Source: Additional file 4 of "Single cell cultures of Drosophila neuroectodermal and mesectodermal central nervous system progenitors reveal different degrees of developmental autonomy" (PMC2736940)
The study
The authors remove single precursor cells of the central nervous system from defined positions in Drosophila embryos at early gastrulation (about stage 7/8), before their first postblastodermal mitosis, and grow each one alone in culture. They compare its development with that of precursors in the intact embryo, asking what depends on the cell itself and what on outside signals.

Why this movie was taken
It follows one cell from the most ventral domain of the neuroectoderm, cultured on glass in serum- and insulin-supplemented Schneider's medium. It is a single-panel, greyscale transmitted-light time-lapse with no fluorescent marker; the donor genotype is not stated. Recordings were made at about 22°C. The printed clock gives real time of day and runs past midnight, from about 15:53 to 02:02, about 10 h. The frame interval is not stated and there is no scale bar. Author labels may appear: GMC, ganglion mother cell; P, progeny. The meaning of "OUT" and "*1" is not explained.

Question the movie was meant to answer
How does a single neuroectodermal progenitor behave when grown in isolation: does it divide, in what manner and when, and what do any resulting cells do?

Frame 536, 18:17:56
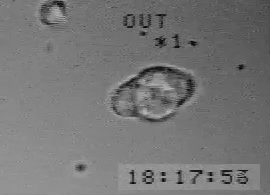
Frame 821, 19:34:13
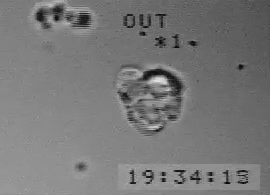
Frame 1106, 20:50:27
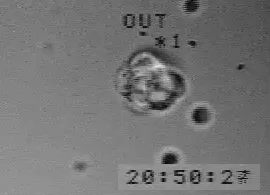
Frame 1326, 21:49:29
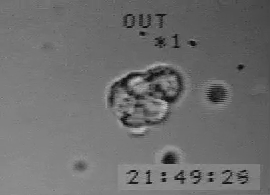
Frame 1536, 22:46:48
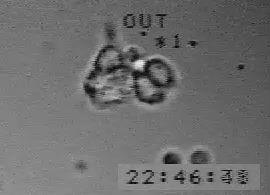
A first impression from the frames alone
The cell count fits a neuroblast that budded only two GMCs, paused for nearly five hours, then divided equally. Seen: buddings at about 16:40 and 17:35, one division of each GMC, then a large rounded cell dividing into two similar halves at about 22:25. About six outlines remain at the end. Inference: these events alone give six cells (two pairs of GMC progeny plus two), so the large cell would be the neuroblast itself, pausing after a 56-minute interval and then switching to a near-equal, possibly terminal, division. Notes 9 and 16 leaned toward a GMC, but that requires at least one hidden extra budding, and a hidden cell or a death to balance the count. A self-timed stop and switch in division mode in a single isolated cell would be informative about lineage termination, although culture stress or a hidden division could explain it.

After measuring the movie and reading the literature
Claimed pause and equal stem-cell division not established
In one cultured fly nerve clone, a round object that becomes two equal cells near 22:15-22:25 could be an older sister pair turning round or an ordinary daughter cell dividing, and nothing shows that it is the stem cell pausing and then splitting evenly.

A neuroblast normally buds small ganglion mother cells (GMCs), each dividing once into two equal cells. The first reader proposed that this isolated progenitor budded only two GMCs, rested nearly five hours, and then split equally near 22:25. If true, one cell alone would have timed its own stop and changed its division mode.

What fails first. No test here can name the late dividing object. Identity is lost while the clone is a tight mound, about 19:35-21:20, so neither the neuroblast, nor a GMC, nor GMC1's progeny can be followed to it. This limits the reader's account and mine alike.

The early part holds: GMC1 is separate by frame 173, GMC2 by frame 385, and progeny pairs are labelled at 641 and 825.

Later, a round object at the upper right becomes two equal cells by about 22:13-22:20, looks like a disc once more near 22:23, and is a doublet from then on. By eye, two outlines already lie there at about 21:25-21:29 and 21:41, which suggests an older pair turning end-on. The authors likewise say that the prominent pair 'seem to be the two progeny of GMC1'.

Two measurements went against that reading. Before the disc, a dark cleft scores high in 9 of 18 frames, but so do 36 of 65 random places in the crowded clone. During the disc, 15 of 24 frames score below zero, against 0 of 50 frames of the known pair. The disc therefore looks more like one cell than like any view of that pair, and an ordinary late GMC dividing is nearly as likely as rotation. Its diameter, 36-39 px, matches GMC1 at 37 px, but the neuroblast at that stage could not be sized reliably.

The arithmetic that pointed to the neuroblast is weak. It required six final cells; I count about seven when the clone spreads out, which implies at least one unseen division. The count is visual and could be wrong by one, so it lowers the claim without refuting it. Figure 3 draws a third GMC and a dashed continuation, proposing no stop.

Seen: buddings, a round object, a doublet, two earlier outlines. Untested: rotation against division, and the identity of the object. This is one event in one clone; the other two movies show midline lineages. I give rotation of an older pair about 45%, a late GMC division 40%, the paused neuroblast 7-8%, and the rest to unresolvable overlap.

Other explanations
(a) A late GMC, from a budding hidden in the mound, divides equally at about 22:13-22:25: about 40%. For: disc scores like a single cell, GMC-like size (37-39 px vs GMC1 37), about seven cells at the end, a possible split at frames 1221-1233. Against: two outlines by eye beforehand; the hidden budding is not clearly seen. 
(b) The neuroblast pauses nearly five hours and then divides equally: about 8%. For: single-cell-like disc; size does not exclude it; no clear budding seen. Against: count of about seven, not the six it predicts; crowding hides buddings; authors assign the pair to GMC1. The count alone does not refute it, being uncertain by one. 
(c) Overlap of unrelated cells or unresolvable: about 7%.

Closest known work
Nearest, opened: PMC2736940, the same recording; asymmetric buddings, one symmetric division per GMC, late pair assigned to GMC1. Differs: no pause or equal neuroblast division claimed. Also opened (passages): PMC13723392, NB3-3 lineages in vivo, thoracic neuroblasts entering quiescence and abdominal ones changing from type 1 to type 0 divisions; same theme, but marked and in the embryo. Abstract only: PMC3832664, 4D live imaging of cultured neuroblast lineages. Left as new: nothing established; only a caution that the authors' GMC1 assignment is itself not provable from this movie.

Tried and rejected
Cleft score as proof of an early doublet: rejected, random crowded places score as high. My first conclusion that the known pair often looks like the disc: withdrawn; it scores at or below 16 in 7 of 17 sampled frames and 21 of 50, but never below 0. Size as an identity test: inconclusive. Volume bookkeeping: depends on focus and spheres, not used. Automatic segmentation of the detached pair failed. Possible hidden budding at 1221-1233: could be stacked cells separating.

